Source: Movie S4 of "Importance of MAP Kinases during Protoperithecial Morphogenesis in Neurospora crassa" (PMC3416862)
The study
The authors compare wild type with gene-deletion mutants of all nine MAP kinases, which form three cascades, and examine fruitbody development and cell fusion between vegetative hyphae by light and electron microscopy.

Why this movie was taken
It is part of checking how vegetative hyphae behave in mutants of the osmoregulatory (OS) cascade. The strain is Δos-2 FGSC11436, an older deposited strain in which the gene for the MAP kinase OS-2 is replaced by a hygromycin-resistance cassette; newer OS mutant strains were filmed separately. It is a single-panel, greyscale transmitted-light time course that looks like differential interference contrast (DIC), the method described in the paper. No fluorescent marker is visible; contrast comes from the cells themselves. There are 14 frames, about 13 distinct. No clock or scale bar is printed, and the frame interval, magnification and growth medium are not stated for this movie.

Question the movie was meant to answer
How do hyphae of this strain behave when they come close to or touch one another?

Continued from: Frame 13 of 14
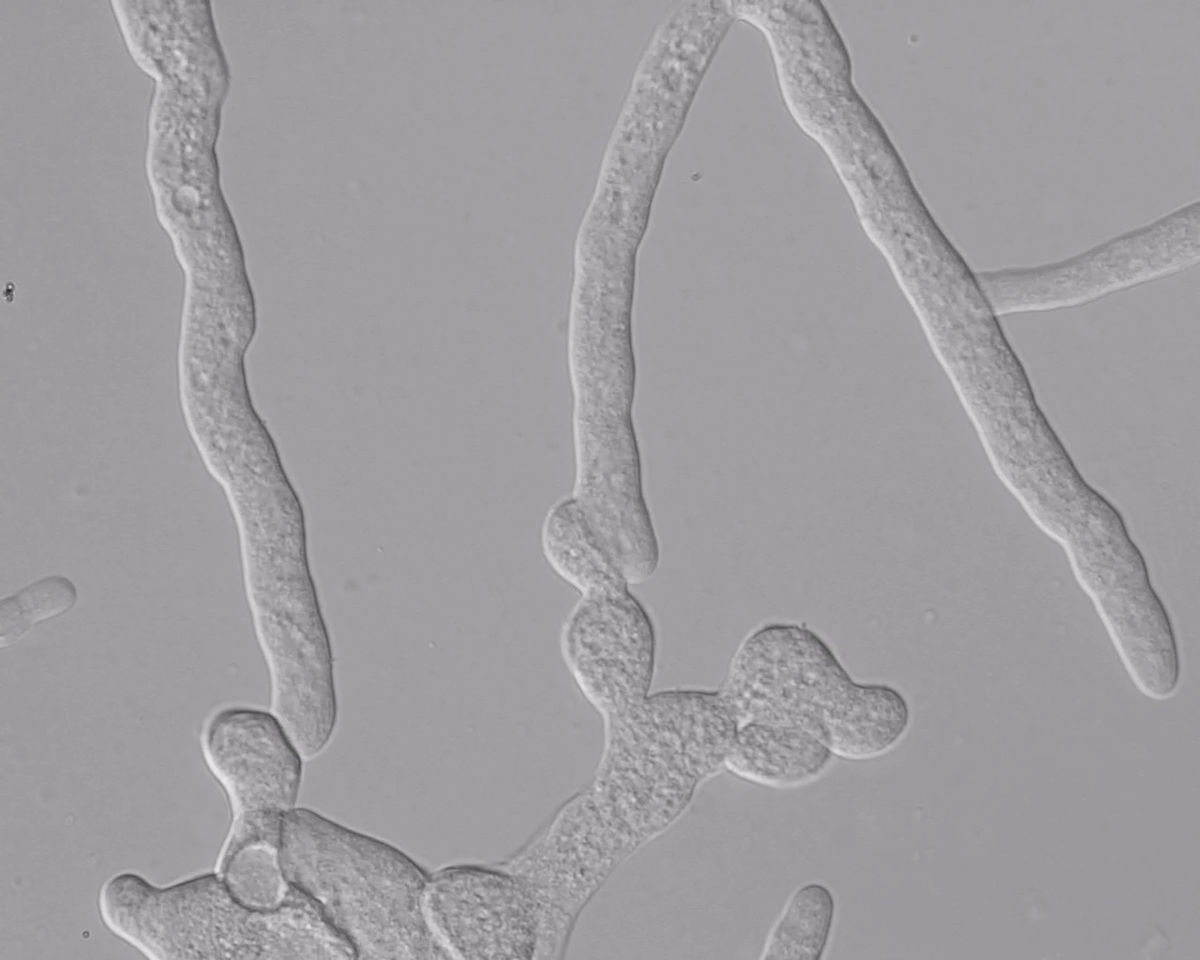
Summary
Hyphae extend when turgor stretches an apex supplied with new membrane and wall by vesicles. This growth continues without OS-2. No clock or interval is given, so frame numbers serve as times; frame 14 repeats frame 13. The free right-hand fork branch grew throughout and gained about two and a half times as much per frame late as early. All four tips gained about half as much or less in the first step as in the next, so that step may have been shorter. The left hypha nearly kept pace with the free branch, and the middle branch, already at a bulb in frame 1, covered about 60% of that distance. The middle tip slid down the bulb's shoulder and dented it. The left tip reached its own bulb at about frame 10 and dented it from frame 11. The hypha from the right, initially fastest, touched the free branch's flank in frame 8; its tip was not seen beyond it. Vacuoles drifted tipward as cytoplasm filled the growing tubes. In the swollen system, a smooth lobe advanced from frame 1, squashed a knob on the left stalk by frame 7, broke the line of their shared boundary in frame 9, and a rounded body swelled from that break in frames 10–13.

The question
Partly answered. Hyphae of this strain approach and touch without clear avoidance or homing. At the bulbs, tips keep growing, slide past and press in the partner's wall; the bulbs send out no branch and the boundaries persist (middle pair, frames 1–13; left pair, 10–13). This fits poor mutual recognition and shows no wide fusion. The side-on meeting is less clear: the incoming tip would have needed until about frame 12 to cross the partner at its earlier pace, so its absence in frame 13 favours slowing or arrest, but hidden overlap or fusion remain possible. A small pore would be invisible here. Loss of OS-2 is unlikely to be the reason by itself: the companion Movie S3 of a newer Δos-2 strain, FGSC17933, which the authors present as successful fusion, shows connected hyphae with granules and large vacuoles streaming through them. A second mutation in the older strain is one explanation. Such fusion-defective background mutations are common in the *Neurospora* deletion collection (PMC10580951), but this movie cannot identify one, and three encounters cannot exclude fusion elsewhere.

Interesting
1. The bulbs yield while the advancing tips stay rounded; the middle bulb's edge retreats by about two-thirds of a hyphal width, the left one's by about a fifth. Bulbs may have lower turgor or a softer wall. Moderately sure, since overlap in depth could mimic some denting, especially in the middle pair. Test with optical sections of stained walls, micro-indentation and turgor measurements.

2. In the left hypha, one large vacuole, traceable in every frame from 7 to 13, travels about one and a half times as far as the tip. What appears to be a smaller vacuole close to the wall moves more slowly than the tip (frames 8–11). This fits forward flow that is fastest along the hypha's centre; motor-driven transport could add to it. Moderate confidence for the large vacuole, low for the small one. Test by tracking labelled vacuoles alongside inert particles, with and without microtubule inhibitors.

3. The rounded body arises where the boundary between smooth lobe and granular stalk breaks, stays joined to it, shares the lobe's smooth texture and reaches about a hypha's width. The lobe is probably sending an outgrowth into or over the neighbouring compartment; a boundary bulging under a pressure difference or a vacuole remains possible. Origin and enlargement are fairly certain, identity is not. Test with vacuole, membrane and wall dyes in three dimensions, comparing newer Δos-2 strains and a back-crossed or complemented strain.

